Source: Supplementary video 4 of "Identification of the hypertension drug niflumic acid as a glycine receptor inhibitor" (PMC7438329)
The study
The authors bathe wild-type zebrafish embryos in drugs from a library of about 1,000 approved or active compounds, touch them, and watch how they move. They look for drugs that may act on glycine receptors, which mediate inhibitory transmission in the brainstem and spinal cord. Selected drugs are also tested on receptors expressed in Xenopus oocytes.

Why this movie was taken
It records the response of one embryo, 48 h postfertilization, exposed for 30 min to 200 µM nifedipine, known as a voltage-gated calcium channel blocker. The tail is touched with forceps. Companion movies show a 1% DMSO control and other drugs. Single greyscale view through a dissection microscope, no fluorescent marker. The Methods give high-speed filming at 200 frames per second (a figure legend mentions 100 Hz frames); the file's frame interval and scale are not stated.

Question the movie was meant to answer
How do the embryo's body and position change, if at all, after touch in the presence of the drug?

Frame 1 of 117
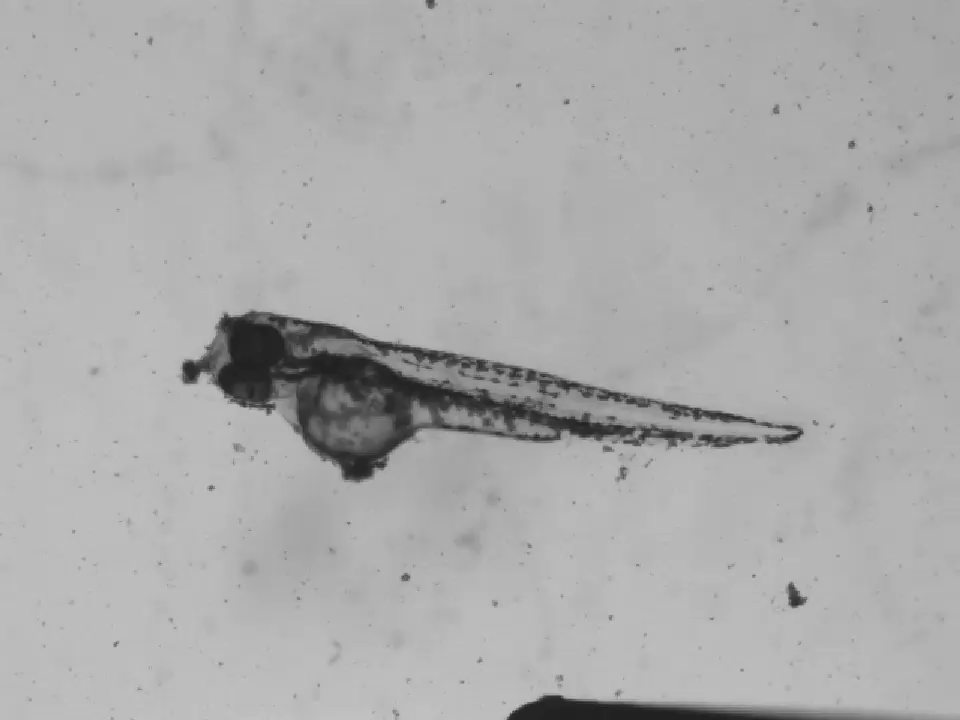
The embryo is at rest and its escape circuit is about to be tested. At 48 h, touch to the tail normally excites Rohon-Beard sensory neurons, which relay through spinal interneurons and hindbrain reticulospinal cells. Motor neurons then release acetylcholine onto the trunk myotomes, giving a fast bend followed by alternating swimming strokes. Glycinergic commissural neurons silence one side while the other contracts. In bandoneon mutants, which lack a working glycine receptor β subunit, touch makes both sides contract together and the body shortens (PMC4925712).

The drug is most likely 5 mM picrotoxin, not nifedipine: the other four movies of the set fit the control, strychnine, nifedipine and niflumic acid, and the one in nifedipine's place shows the reported dorsal bend. Picrotoxin blocks GABA-A receptors and also zebrafish glycine receptors; many of their heteromers lack the picrotoxin resistance known in mammals (PMC6130310). The touch therefore asks whether the two sides still alternate.

The trunk and tail lie straight, with no bend or shortening, so the drug is not holding the muscles in visible contracture. The embryo lies obliquely on its side, with both pigmented eyes, a rounded yolk with its extension, and rows of melanophores. Ragged dark material clings to snout and yolk; whether it is debris or damaged tissue is unclear. The forceps are still clear of the tail. One frame cannot distinguish quiet rest from paralysis.

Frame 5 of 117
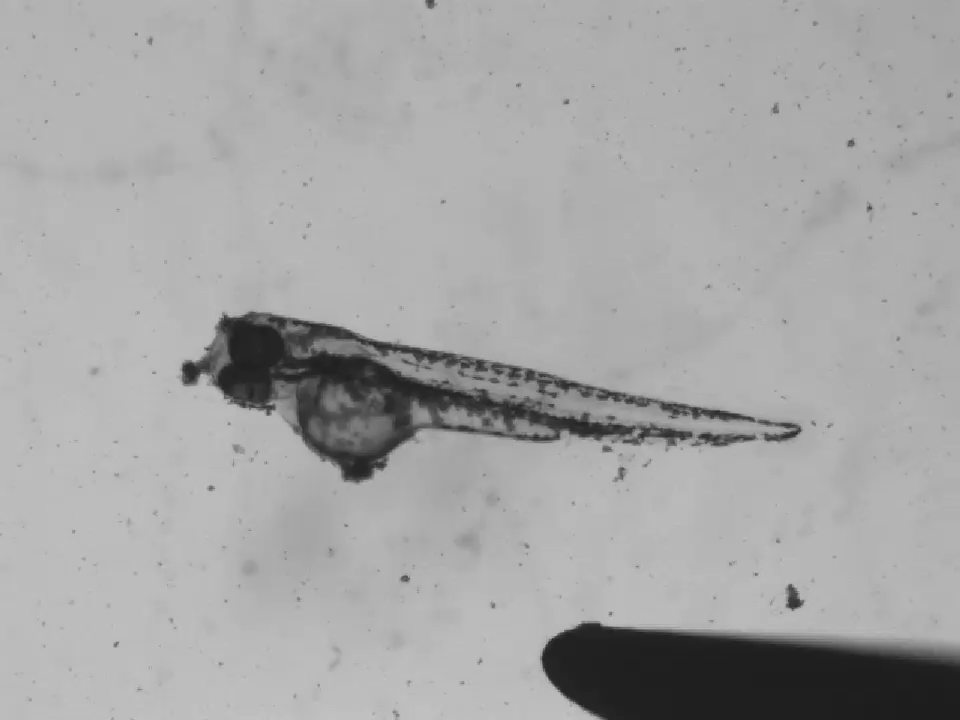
The embryo stays at rest while the forceps move toward its tail, so its escape circuit has not yet been triggered by touch. Trunk, head and yolk keep their line. The tail tip has eased dorsally and headward by less than 1% of body length, and loose particles beyond it slip headward by a similar amount, so displaced water is a likelier cause than a twitch of the myotomes. The tool is still well short of the skin, where the Rohon-Beard endings lie.

This stillness says little about the drug. From other work, embryos at 48 h spend most of their time motionless unless touched, and the companion control embryo also ignores the approaching tool. The interval may be only tens of milliseconds if the frames keep the filming rate. It does give a nearly steady pre-touch baseline, without spontaneous twitching, against which to judge the response.

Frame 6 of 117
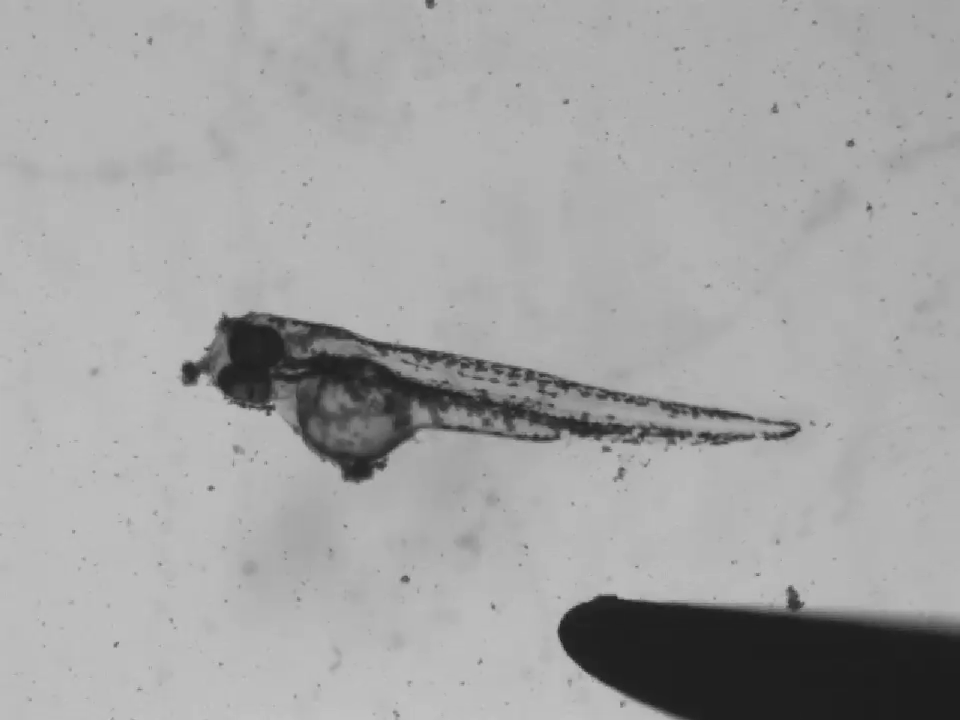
The embryo shows no active movement, and its escape circuit is still untouched: the forceps have moved closer to the tail but a wide gap of water still separates them from the skin. Trunk and yolk extension hold the same line, so the myotomes on neither side are producing a visible bend or shortening.

The tail tip leans a fraction further dorsally, away from the tool, and the loose particles beyond it slip headward. The advancing tool is therefore probably moving some water already, and the thin tail end gives way to it. The Rohon-Beard endings may receive a faint mechanical input, too weak to evoke a response. Continued stillness does not show whether picrotoxin has altered inhibition, because lost inhibition would show mainly once the motor circuit is driven.

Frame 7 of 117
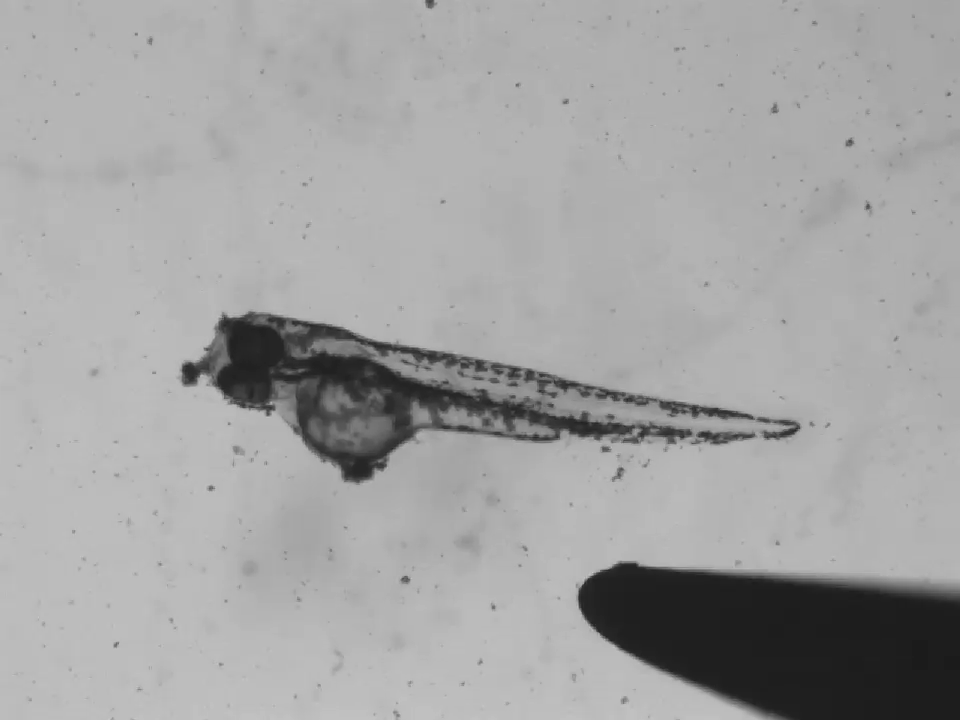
The embryo still gives no active response, and its escape circuit remains untested: the forceps have come nearer, but open water still separates them from the tail skin and its Rohon-Beard endings. Trunk and yolk extension keep the same outline, so the myotomes are not bending or shortening the body on either side.

The tail tip has now leaned dorsally by nearly 1% of body length in all, in small steps that follow the tool, and the particles beyond it have slipped headward by a little less. This fits water displaced by the forceps acting on a thin, flexible tail. The lack of response most likely reflects a weak stimulus, and it remains uninformative about whether picrotoxin has weakened spinal inhibition.

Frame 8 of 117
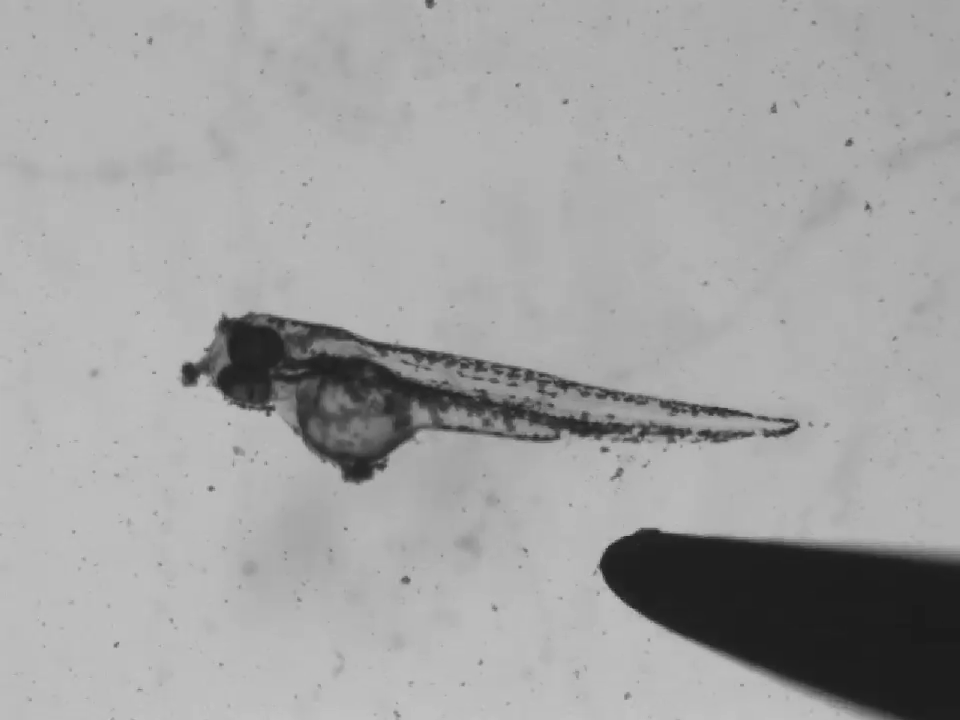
The embryo's trunk and tail muscles stay quiet and its escape circuit is still untouched: the forceps have come closer again, but open water still separates them from the skin. The tail tip goes on leaning dorsally, away from the tool, while the particles beyond it slip headward and do not share that dorsal movement. The lean has grown smoothly with the tool's approach, so passive bending by displaced water fits better than a twitch. The trunk shows no bend or shortening.

Whatever picrotoxin is doing, the embryo shows no spontaneous coiling or spasm in these frames. That argues against strong ongoing hyperexcitability. It does not exclude weakened inhibition, which may stay hidden until touch drives the motor circuit.

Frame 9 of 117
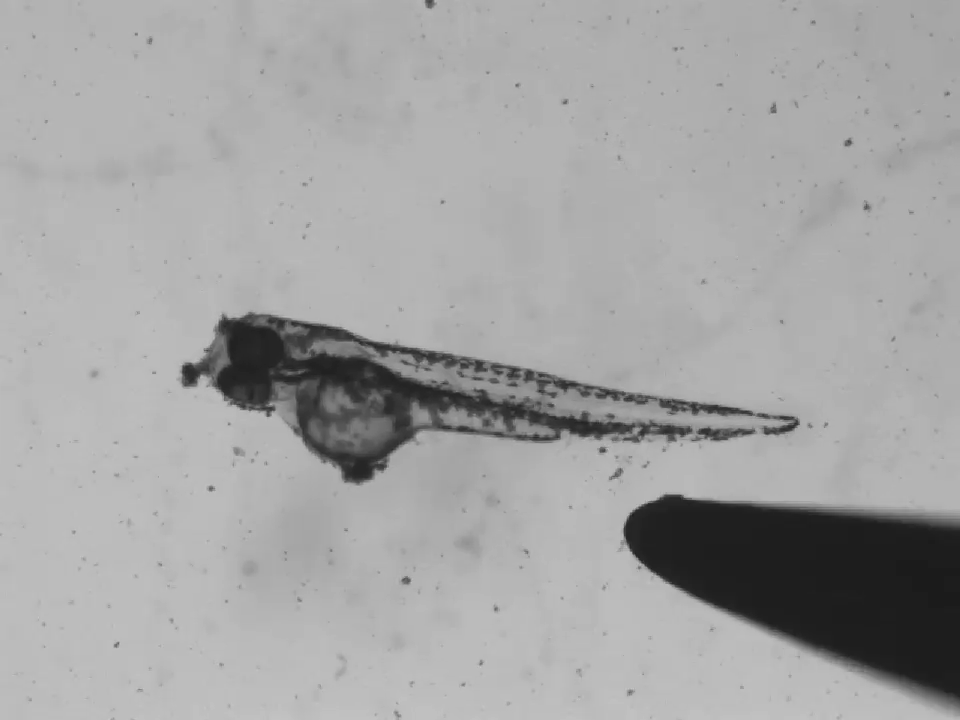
The embryo still shows no active response, and its escape circuit has yet to receive a clear touch: the forceps are nearer the tail, but a strip of open water still separates them from the skin. Head, yolk extension and trunk keep their position and outline, so the myotomes are producing neither a one-sided bend nor the shortening expected if both sides contracted together.

The tail tip's lean away from the tool reaches about 1.5% of body length, each step slightly larger than the last as the tool approaches. Water pushed ahead of the forceps probably bends this thin, flexible end; the particles beyond it slip headward, as moving water would carry them. If flow is reaching the skin, any input to the Rohon-Beard endings is not enough to evoke visible movement. That does not reveal a picrotoxin effect, because an untreated embryo might also ignore so weak a stimulus.

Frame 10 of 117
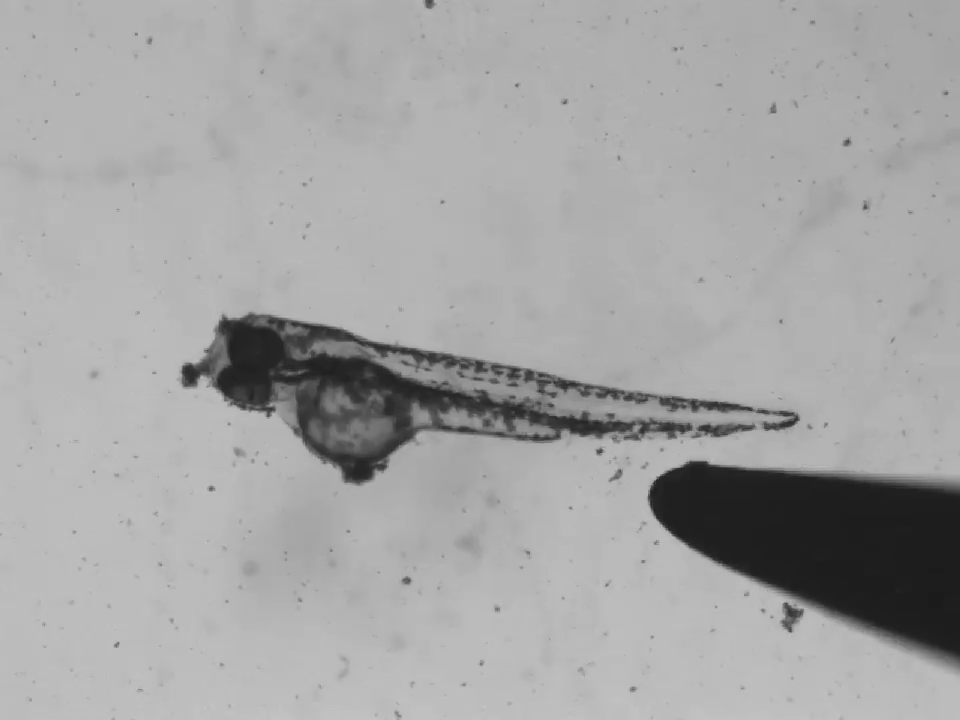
The embryo's tail end is giving way further as the forceps close in, but its escape circuit has still not visibly fired. The tip moves on from the tool in a larger step than before, and the displacement fades toward the trunk. Head, yolk and anterior trunk stay in place, and a narrow strip of water still separates the tool from the skin.

This pattern best fits passive bending of a thin, flexible tail by displaced water. Particles just beyond the tip hardly move in this step, though they may be resting on the dish, so they are a weak guide to flow around the tail. A small contraction of caudal myotomes on the far side cannot be excluded, but an escape would normally bend much of the body quickly. If water is pushing the tail, the Rohon-Beard endings may be receiving a weak input, still too little to test picrotoxin's effect.

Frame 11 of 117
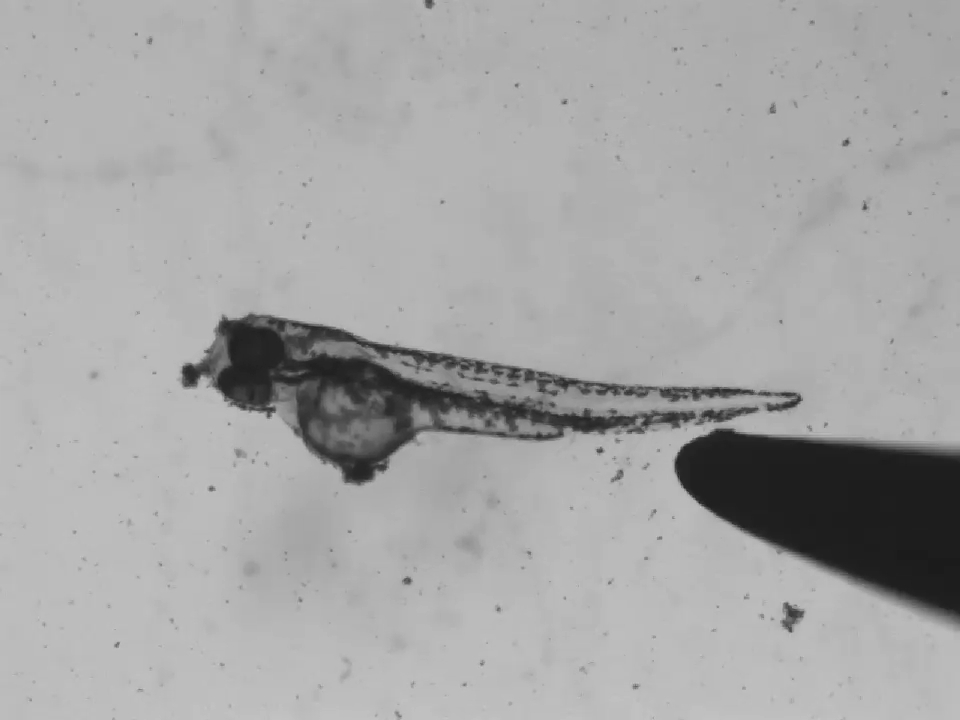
The embryo's tail is being bent away from the forceps, most likely passively, and its escape circuit has still not produced a recognisable response. The bend has grown and now reaches forward toward the end of the yolk extension, but it rises smoothly to the tip in step with the tool, while head, yolk and anterior trunk stay put. An escape contraction would more likely swing much of the body and turn the head, and neither happens here. A weak one-sided contraction of caudal myotomes remains possible.

Earlier notes judged the gap to the skin from the pigmented edge, but the transparent fin fold extends beyond it, so the forceps may already be pressing on that fold. That would explain why the tail moves while particles past its tip stay nearly still. The fold's skin contains sensory endings, so touch input may be starting. Without a clear moment of contact, the lack of an escape cannot yet be attributed to picrotoxin.

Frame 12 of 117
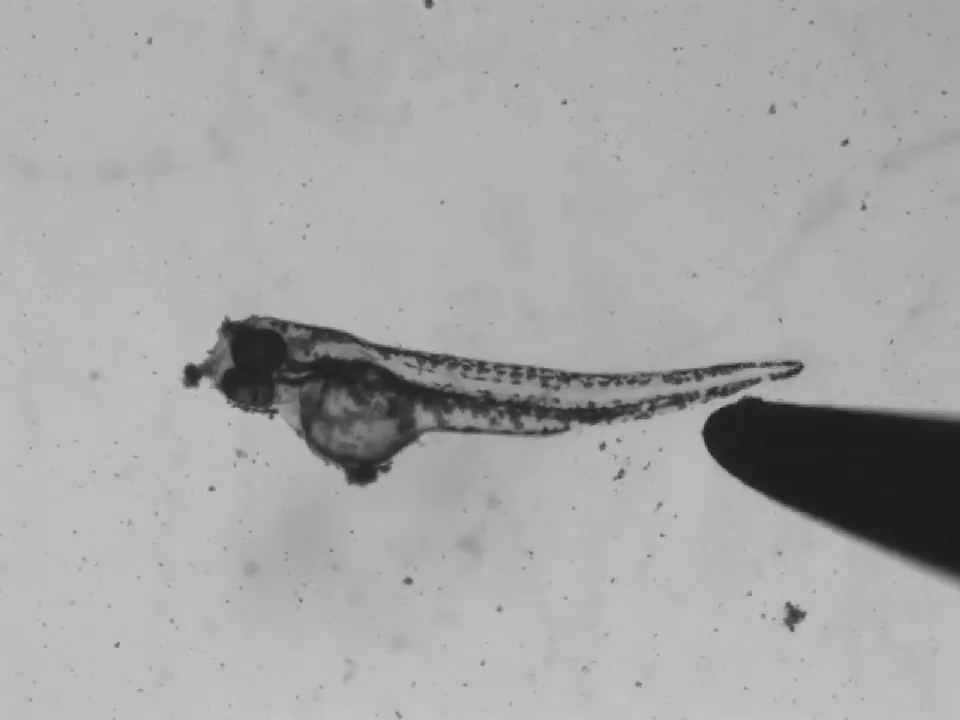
The forceps are now pushing the embryo's tail aside, so the touch stimulus is probably being delivered, but the escape circuit still shows no recognisable output. The tail tip moves about as far as the tool does and the narrow clear strip between them barely changes. This supports the idea that the transparent fin fold fills that strip and carries the push. Rohon-Beard endings in the fold's skin should now be deformed, although their firing cannot be seen.

The bend deepens and reaches forward past the end of the yolk extension, while head and yolk shift only slightly tailward, as if the stiff trunk were transmitting the load. There is no sharp head turn or clear shortening, so neither a one-sided nor a two-sided contraction is evident, though a weak one could be hidden in the push. The companion control embryo also shows nothing active this early in its push, so a normal reflex delay can explain the silence without any drug effect.

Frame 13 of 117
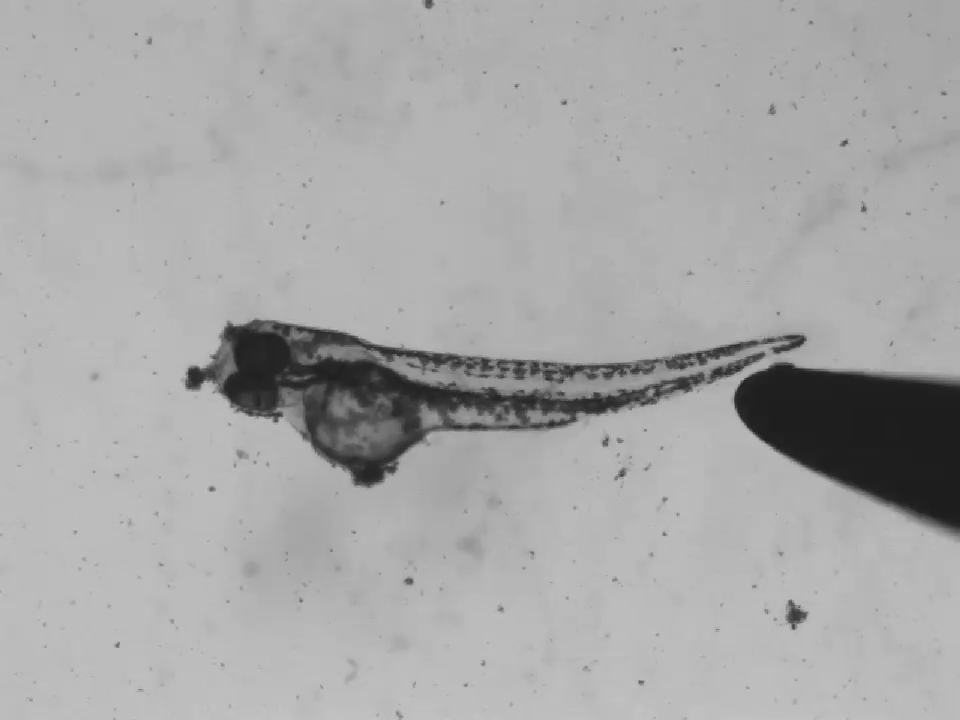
The forceps push the embryo's tail further, and the escape circuit still gives no recognisable motor output. The tail tip is displaced about as far as the tool, while the head and yolk shift slightly the opposite way and tailward. The body is therefore pivoting around the trunk near the end of the yolk extension, as a flexible, unanchored body would when pushed at one end. The tool also slides toward the tail tip, so skin friction may be dragging the embryo a little.

The bend's direction also argues for a passive cause: the tail curves mainly toward the dorsal side, whereas escape and swimming myotomes bend the body left or right. The embryo's oblique posture makes this clue imperfect. The slight loss in head-to-tail span fits the deeper curve, with no need for contraction of both sides. Rohon-Beard endings are probably still being deformed. In the companion control the first head turn comes about three frames after the tail begins to be pushed, so silence here is still within a normal reflex delay if both were filmed at the same rate.

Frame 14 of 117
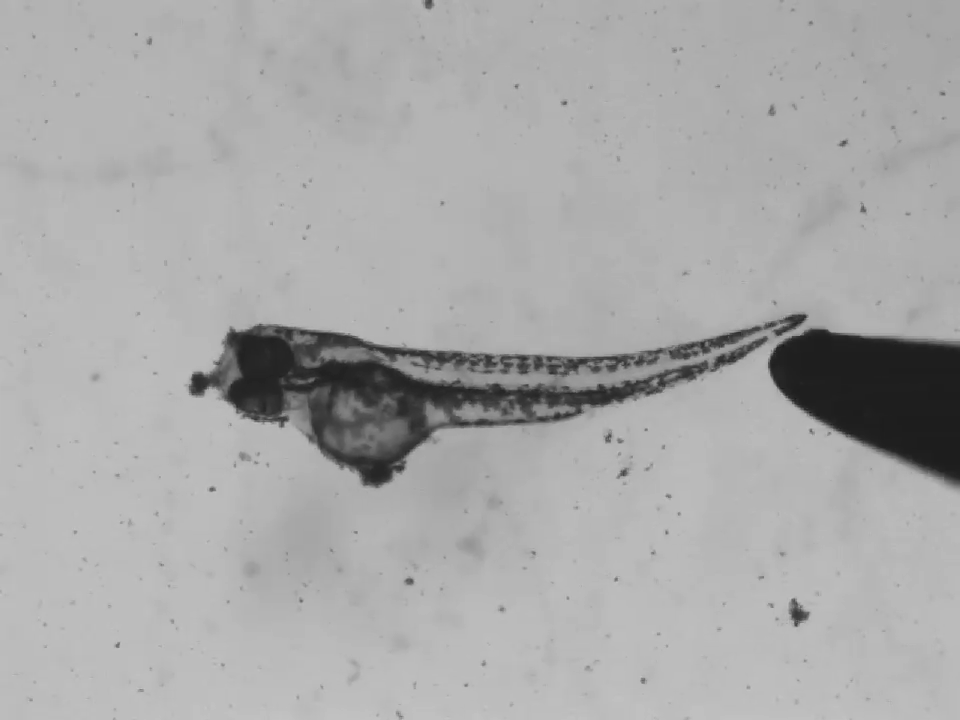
The embryo's tail is still being carried by the forceps, and its escape circuit gives no recognisable motor output. The tail swings further dorsally as the tool rises and slides toward the tip. In the previous frame the last part of the tail levelled off beyond the tool, as a soft end lagging in water would. Now that the tool lies beneath it, that end follows the slope of the rest. This link between shape and contact point strengthens the passive reading, although weak caudal contraction could still be hidden.

The head and yolk move slightly tailward, with a small counter-rotation, consistent with drag and pivoting. The head does not turn sharply to one side, and the slightly shorter head-to-tail span is explained by the deeper bend. The sliding touch probably stimulates fresh Rohon-Beard endings along the tail fin, so the stimulus looks adequate. The companion control was already turning its head at about this delay from the start of the push, so a missing C-bend now begins to matter, though the contact times are too uncertain for one frame to decide.

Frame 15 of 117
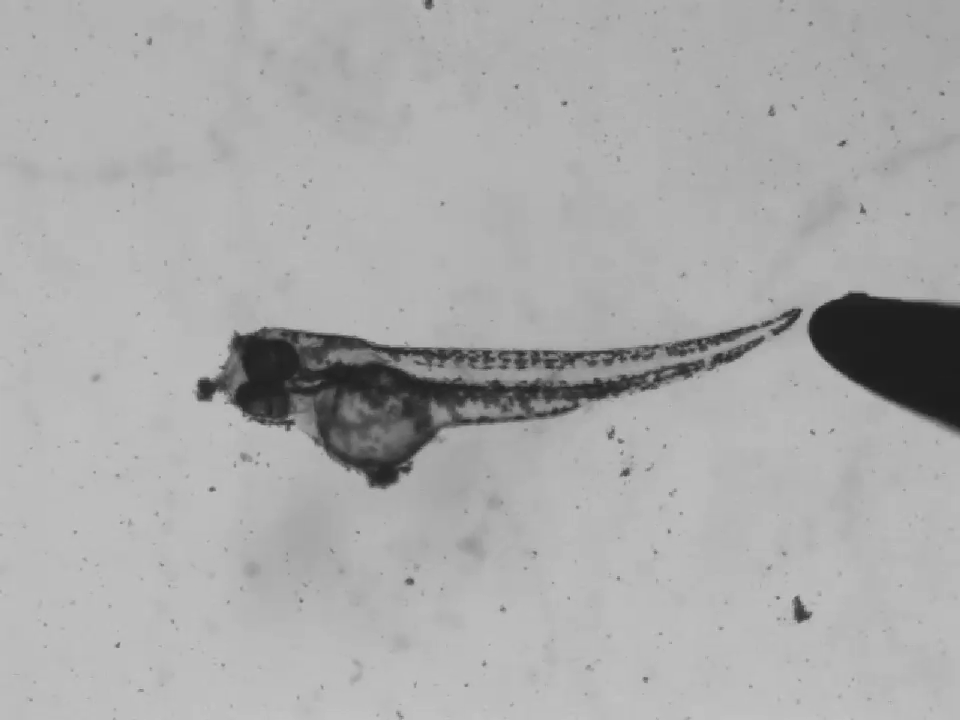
The embryo's trunk may be starting to contract, though the evidence is only a small change over one frame. The forceps have slid off past the tail tip, yet head and yolk move tailward while the tip moves slightly headward, reducing the head-to-tail span by about 2%. Most of the loss lies between the yolk and the end of its extension; the head and the tail beyond it keep their lengths. The dorsal bend does not deepen, so the explanation used for earlier shortening fits less well here. Drag toward the retreating tool would not pull the tip headward, and nearby particles drift the other way.

Near-simultaneous contraction of myotomes on both sides would shorten a trunk like this, as expected when glycinergic inhibition fails. A bend or roll toward or away from the viewer, or passive recoil after release, could look similar. No sharp head turn or sideways bend appears. If the shortening grows now that contact seems over, muscle activity becomes the better reading.

